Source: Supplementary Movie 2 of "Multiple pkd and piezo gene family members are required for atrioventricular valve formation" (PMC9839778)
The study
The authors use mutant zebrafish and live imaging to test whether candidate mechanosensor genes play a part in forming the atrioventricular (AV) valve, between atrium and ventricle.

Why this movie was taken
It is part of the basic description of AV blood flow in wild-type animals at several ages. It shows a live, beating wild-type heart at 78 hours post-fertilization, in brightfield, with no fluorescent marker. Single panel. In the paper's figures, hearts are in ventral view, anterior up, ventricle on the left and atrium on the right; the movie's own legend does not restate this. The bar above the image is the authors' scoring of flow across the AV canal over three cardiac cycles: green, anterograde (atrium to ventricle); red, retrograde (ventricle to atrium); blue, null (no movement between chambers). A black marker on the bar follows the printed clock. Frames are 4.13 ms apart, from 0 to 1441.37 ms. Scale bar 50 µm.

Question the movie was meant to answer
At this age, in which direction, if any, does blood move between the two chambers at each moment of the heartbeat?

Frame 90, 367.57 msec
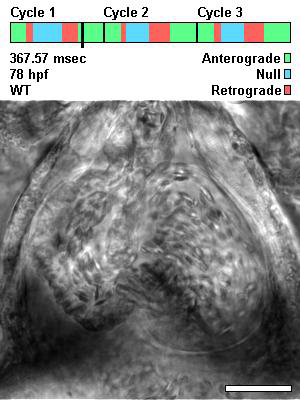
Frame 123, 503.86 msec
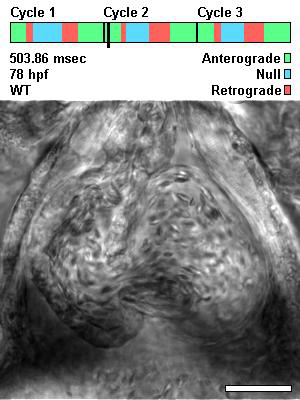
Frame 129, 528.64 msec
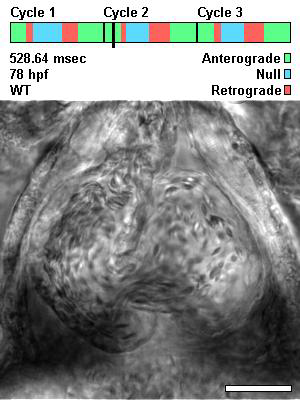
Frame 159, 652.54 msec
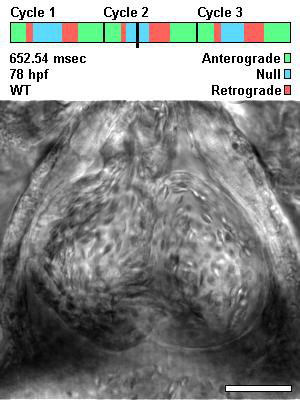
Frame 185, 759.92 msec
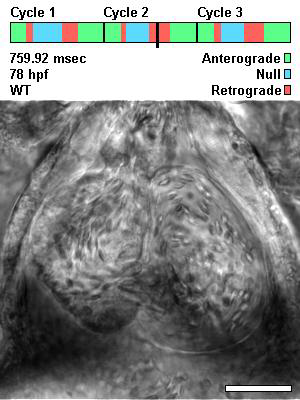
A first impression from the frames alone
The short backflow is scored while the atrium is still contracting. In cycle 2 the short backflow is scored at about 568-596 ms. The posterior atrium draws in until about 590 ms and the anterior atrium until about 606 ms (notes 8 and 13 describe the same order in cycles 2 and 3). Blood is incompressible, so a shrinking atrium can accept blood from the ventricle only if it loses more through its venous inlet. The other options are that the atrium changes out of plane, or that the apparent backflow is canal tissue sliding toward the atrium. During this window the posterior canal fold does slide toward the atrium and lift into an arch (frame 140). Curved cells just inside the atrium in cycle 1 (frame 30) suggest that some blood really crosses. Either the atrium also empties into the veins at this stage, or part of the scored short backflow is wall motion. Both would change how the shear input is read.

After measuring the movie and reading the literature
Brief heart backflow starts before the atrium relaxes
In one 3-day-old zebrafish heart, in each of three filmed beats, material in the canal between the chambers moves back toward the atrium for about 20-25 milliseconds while the atrium's visible outline is still shrinking; what drives it, and where the displaced blood goes, was not tested.

The first reader noticed that the brief ventricle-to-atrium interval on the authors' bar falls while the atrium still seems to contract. In this one fish that holds in all three beats. The scored intervals are frames 20-29, 138.5-145 and 255-263.5. An atrial outline carried by optical flow keeps losing area through each, by roughly 15%, 9% and 10%, and is smallest at frames 30, 145 and 263-264, as the interval ends. The outer wall takes part, not only the canal side. Relaxation starts at the posterior wall, about frame 141, and reaches the anterior wall at about 147-148.

What moves is probably mostly blood. In three of three beats canal texture moves toward the atrium at up to 5-6 px per frame, about 1 mm/s, much faster than the fold or septal wall sideways. Only two individual cells could be followed by eye, in two beats. The motion is short, 10-15 um, and dies away three to seven frames before the scored interval ends, so part of the scored length is not matched by canal flow.

The cause is untested. Canal height, three-dimensional volume and the venous inlet were not measured. My preferred reading, at about 45%, is that the closing canal squeezes out its own contents: the posterior fold lifts at the same time, and the canal moves more than its ventricular end. Two results count against it. The ventricular end also moves backward, by about half the canal's travel in the first beat and a quarter in the others, and the ventricular wall is already moving inward in the one beat measured. Early ventricular contraction is therefore a serious rival. The volume puzzle also stays open: a shrinking atrium that receives fluid must lose more by its vein or deepen out of plane. No outgoing stream was seen, but the inlet is unresolved and there was no positive control.

Elsewhere support is mixed. The atrial outer wall is still moving in at scored onset in the pkd1a and triple mutants, one beat each, but not at 54 hpf. Backward cell motion was confirmed in neither mutant. At 102 hpf no early backflow is scored.

The source paper pools all backflow into one percentage in the text and Fig. 1 that I examined; Figs 2, 3 and 6 were not opened as images. Reversal at the end of the atrial wave is already described in younger zebrafish, with related reports in checks. What is left is a timing measurement in one fish: a new case of a known kind.

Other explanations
(a) Early ventricular contraction overlapping the end of atrial contraction: about 30%. For: ventricular outer wall inward from about f133, up to 111 px2/frame at f136 (1 beat measured); ventricular end of canal moves too, most in cycle 1. Against: the wall moves out again at f145-148, so part may be whole-heart shift.
(b) Atrial loss to the vein as the main route: about 10%; may accompany (a) or the canal squeeze. For: in-plane bookkeeping. Against: no outgoing stream seen at the posterior edge f120-142, cells appear at f143-148, but one beat viewed, inlet unresolved and no positive control, so not excluded.
(c) Projection: atrium deepens or moves through the plane while its outline shrinks. Untestable here; compatible with all others and could remove the paradox.
(d) Wall sliding only: about 10%. Against: in 3 of 3 beats canal texture outruns both walls by 3-6 px/frame at peak; 2 cells followed. For: window correlation cannot by itself separate packed cells from a moving cushion surface, and late in the scored interval little canal motion remains.
(e) Scoring offset: about 5%. Measured onset is 0-3 frames before the scored onset, within bar resolution, and would enlarge the overlap.

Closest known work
Nearest: PMC3751826 (opened): zebrafish simulation; at 20-30 hpf 'at the end of peristaltic wave, contraction of tubular structure induced the flow reversal through the AV canal', and the next inflow wave prevents reversal into the inflow tract. Same: AV reversal at the end of the wave. Left as new: frame-by-frame overlap with atrial shrinkage at 78 hpf, in one fish.
PMC5769631 (opened): 36-48 hpf, red cells carried back 'in between the ventricular and atrial contractions'. Same event class; not timed to the atrial minimum in the passages read.
PMC11346936 (opened): medaka, negative AV pressure drop and about 1 mm/s retrograde flow near the end of ventricular filling at 8 and 13 dpf. Similar phase and speed; other species.
PMC2773122 (opened): frame-by-frame retrograde flow fraction, 36-58 hpf.
PMC6831700 (opened): immature valves let blood back at 72 hpf. PMC9409458 (opened) cites Bulk 2016 and Bark 2017 on AV retrograde flow mechanisms; neither was opened, and either might already contain this.

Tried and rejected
Wall-sliding-only: disfavoured, not fully excluded. Repeated frames: none. Mutant canal tracking: pkd1a canal window shows 0 px horizontally during the scored backflow and its atrial-mouth window scatters (+4 to -3); triple mutant windows -1 to +1 px. Negative or uninformative, since steps were whole pixels and windows may lock on tissue. 54 hpf: outer-wall overlap absent, with uncertain contour. Window tracking aliases at fast forward flow (before about f131), so forward flow was not a usable positive control and no speeds are quoted there. Venous outflow: none seen, no sensitivity control. Ventricle wall measured in one beat, every third frame.

